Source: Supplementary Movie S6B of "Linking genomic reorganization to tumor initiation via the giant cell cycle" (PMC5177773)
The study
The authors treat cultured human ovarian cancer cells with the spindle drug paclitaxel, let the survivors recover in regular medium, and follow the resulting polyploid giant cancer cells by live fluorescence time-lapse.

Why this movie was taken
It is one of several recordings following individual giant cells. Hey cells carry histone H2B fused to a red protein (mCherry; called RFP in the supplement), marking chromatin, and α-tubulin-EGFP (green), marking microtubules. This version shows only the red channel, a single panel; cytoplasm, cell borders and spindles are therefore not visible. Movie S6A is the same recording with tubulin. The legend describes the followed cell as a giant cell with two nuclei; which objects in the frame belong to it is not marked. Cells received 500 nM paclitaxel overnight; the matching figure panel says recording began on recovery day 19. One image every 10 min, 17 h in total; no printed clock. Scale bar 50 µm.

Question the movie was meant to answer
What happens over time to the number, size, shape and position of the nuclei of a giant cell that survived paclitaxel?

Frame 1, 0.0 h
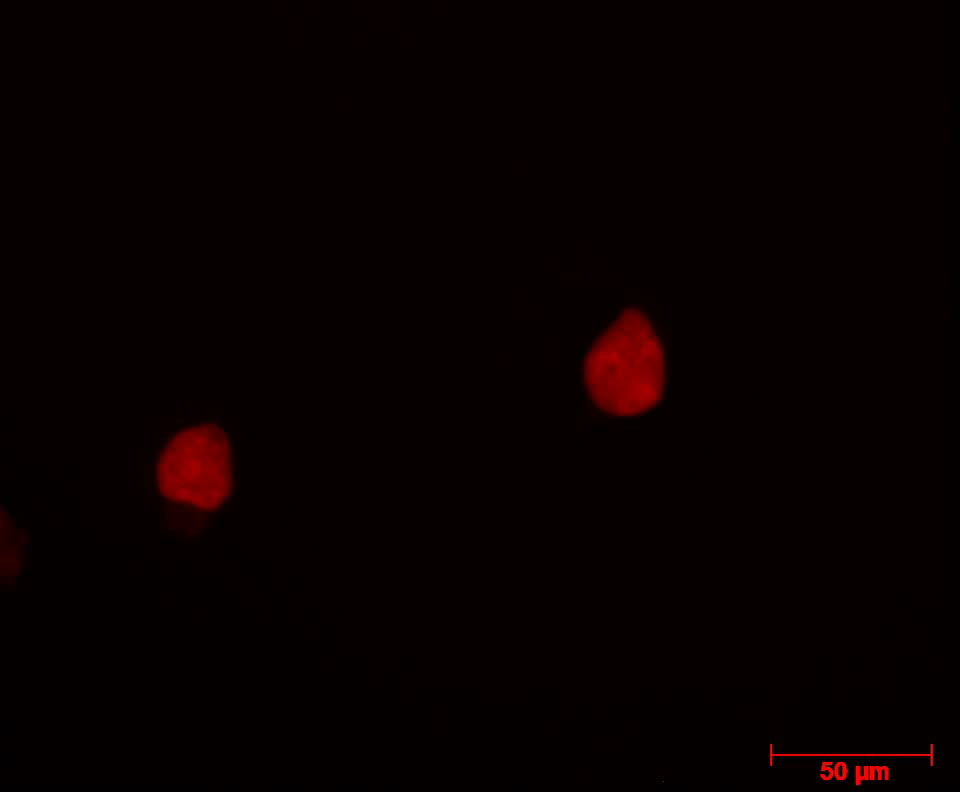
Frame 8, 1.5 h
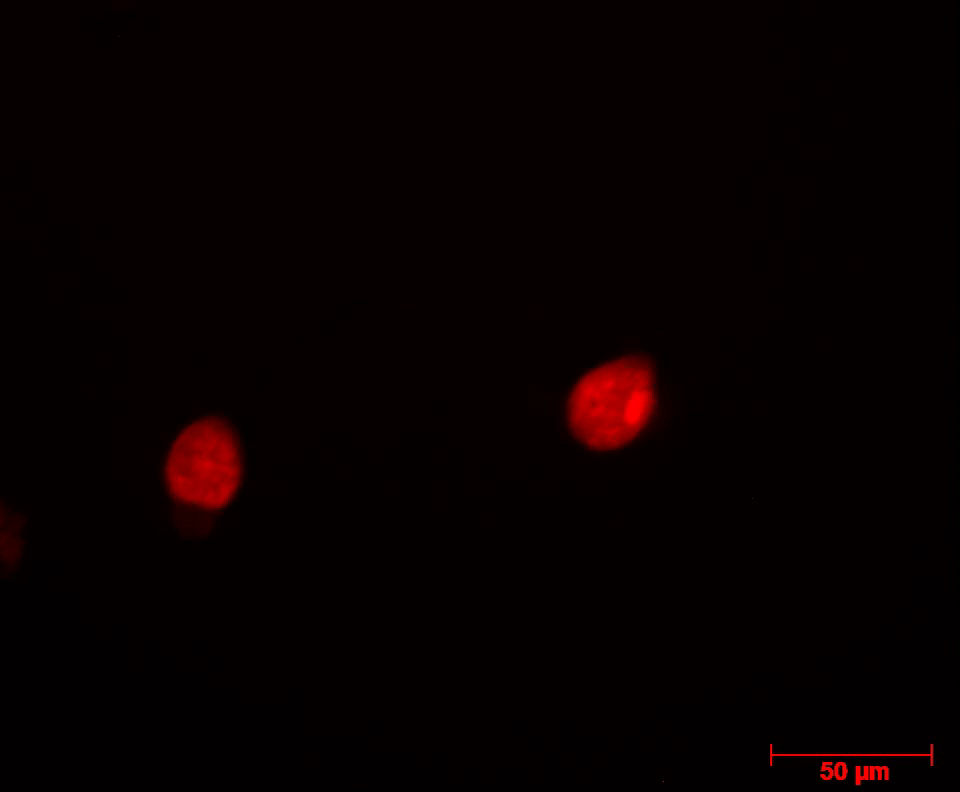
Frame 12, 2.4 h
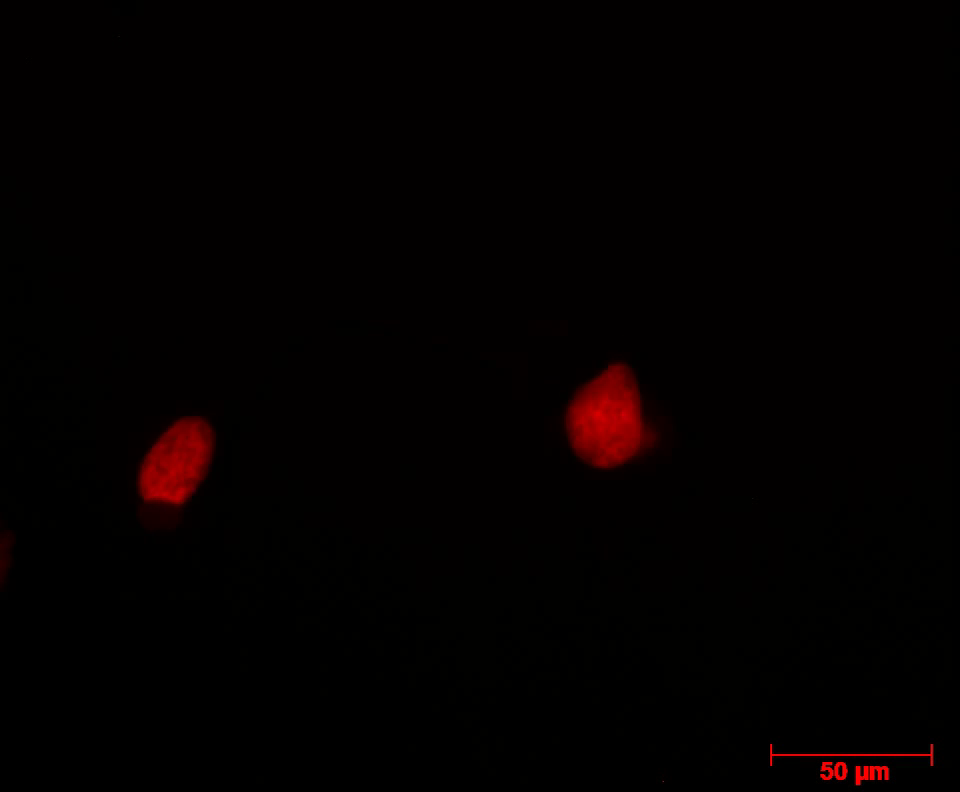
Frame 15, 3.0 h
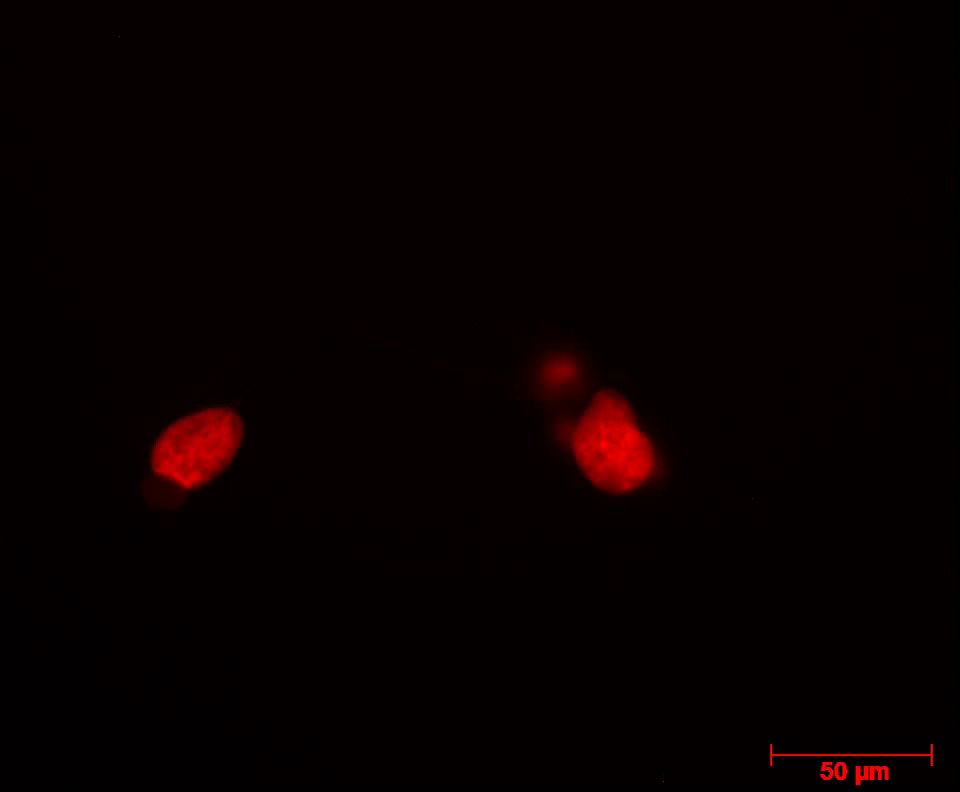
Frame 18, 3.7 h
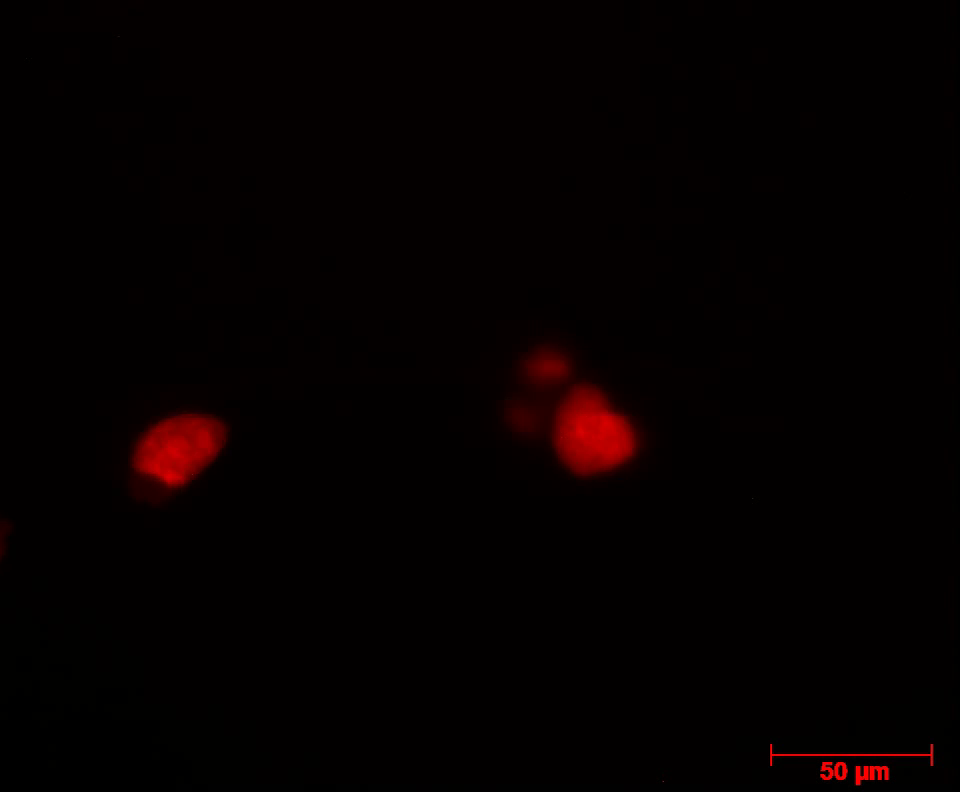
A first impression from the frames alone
A probable binucleate giant separates its two halves while both nuclei stay in interphase. Seen: two whole, mottled nuclei separate from about 135 to 197 µm with no condensation or anaphase. The notes on the tubulin version describe a strand that thins, breaks up and is gone by 14.0 h. Known: traction-driven cytofission occurs in other cells. Inference: one binucleate survivor may become two cells without mitosis, reducing the number of nuclei per cell but not the DNA per nucleus. This differs from both budding and mitotic depolyploidisation. Cytoplasmic continuity at the start was not tested.

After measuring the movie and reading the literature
A two-part giant cell loses its last thread
In one recording, two drug-surviving cancer cell bodies that were already far apart and joined only by a thin thread lose that thread while both nuclei stay intact, but the film cannot show that they were ever one working cell.

What cannot be tested comes first. This film has no dye transfer, no bleaching, no earlier frames and no force measurement. It cannot show that the two bodies were one cell, nor what pulled them apart. What follows concerns one pair of bodies in one recording.

Two large nuclei lie 136 µm apart at the start. The tubulin version shows each inside its own cell body, joined by one arched, tapering thread. The nuclei first come closer, to 122 µm, then move apart to 197 µm at frame 80 and 208 µm at frame 86, and end near 183 µm. The first reader's figures are right, but the movement is not a steady pull, and the cited window omits frames 81-102. The bodies do not rejoin there.

Neither nucleus passes through mitosis. Both are found in 102 of 102 frames, intact, with median areas of 492 and 566 µm². Mitoses are obvious by eye in the untreated and multipolar movies, though my automated control was too coarse. The right nucleus is not quiet: fragments appear beside it, which the paper reads as budding.

The thread nearly disappears at time points 13-23 and then returns, so focus probably explains that gap. It is intermittent after 41. By 60-62 the left body carries a free tail, and by 66-68 no link is visible. Loss of the link is well supported; the hours are not, because the clocks conflict.

The starting state is the weak point. Similar nuclear size and histone brightness suggest a common origin, but mitotic sisters with a long-lived bridge would look the same, and I rate that origin likelier (0.45) than cytofission of a compact binucleate cell (0.3). A nanotube is possible (0.2). Brightness ratios between the halves drifted even while the thread was visible and do not support sharing.

The paper describes this recording only as budding. Figure 2e prints the thread at time zero and then crops to the right body. Yet Figure 2f and Movie S7 show a multinucleate giant dividing by cytofission without a spindle, counted at 6.3%. Tension rupture of bridges between human cells is published, and a check's paper cites a 2013 study of interphase cytofission that I could not open.

Verdict: a real separation that the paper passes over, and a weaker case of something the authors filmed better. None of the three independent movies opened repeats it exactly. Its overlap with fragment release adds little, since S7's legend already pairs budding with cytofission.

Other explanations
1. Mitotic sisters with a persistent bridge that finally breaks (0.45). For: thin strand between two similar single-nucleus bodies at frame 1; S1 daughters stay linked for a time after mitosis; tension rupture of such bridges is published. Against: no midbody identified; strand over 100 µm long; mitosis not recorded. This would be late cytokinesis, not a reduction of a giant cell's nuclear number.
2. Interphase cytofission of a compact binucleate giant (0.3). For: the authors' label; S7 shows a compact multinucleate cell doing it. Against: no compact stage is recorded.
3. Nanotube or retraction thread between two separate cells (0.2). For: ovarian cancer cells make nanotubes (abstracts only); arched, apparently suspended strand. Against: broad tapering roots at both ends in frames 1-10.
4. Focus or display artefact. Likely explains the reversible fade at points 13-23. Unlikely for the end: free tail, and bodies moving independently.
5. Mitosis missed between frames: very unlikely; intact nuclei in 102 of 102 frames.

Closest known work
NEAREST OPENED: PMC5177773 (source): spindle-free cytofission of paclitaxel-survivor giants, filmed and counted; same cells and drug, recorded from day 19. Differs: S7's cell starts compact with many nuclei; S6's bodies are already apart. LEFT AS NEW: only that the S6 pair also loses its thread, in the same recording as fragment release.
PMC5823655 (opened, passages): human fibroblast daughters held by a bridge without midbody proteins are pulled apart, >95% within 9 h on stiff fibronectin. Same: a thin bridge stretches and ruptures without a new mitosis. Differs: normal cells after suspension. It cites Choudhary et al. 2013 PNAS, 'Interphase cytofission maintains genomic integrity of human cells after failed cytokinesis', for fission of binucleate epithelial cells in about 2% per cycle; I searched but could not open it.
PMC6702736 (opened, passages): septin-stabilised bridges that break by 'cytofission' on re-adhesion; same mechanism class, other cells.
PMC7594744 (opened, passages): mouse ES sisters stay joined by tubulin bridges and exchange GFP; no giant cells.
PMC11199982 (opened with keyword search; no relevant passage).
PMC5190014, PMC7828401 (not opened; abstracts): nanotubes in ovarian cancer cells.

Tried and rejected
One dim frame as the breaking point: rejected; the strand faded at points 13-23 and returned.
Left/right fluorescence ratios as a test of shared cytoplasm: inconclusive. H2B ratio moved from 0.93 to 1.32 and the tubulin sum ratio from 0.31 to 1.08, changing even while the strand was visible; focus, display scaling and cell height confound both, and red display level jumps at frames 12, 15 and 24. This gives no support for equal mixing.
Late ridge-path medians: rejected at points 90, 94, 95, where the path detours (333-356 px).
Automated condensation control on S1: too coarse; replaced by visible mitoses.
Steady outward traction: came out against; distance first falls from 136 to 122 µm and drops again after 208 µm.
Literal hours: rejected; clocks conflict.

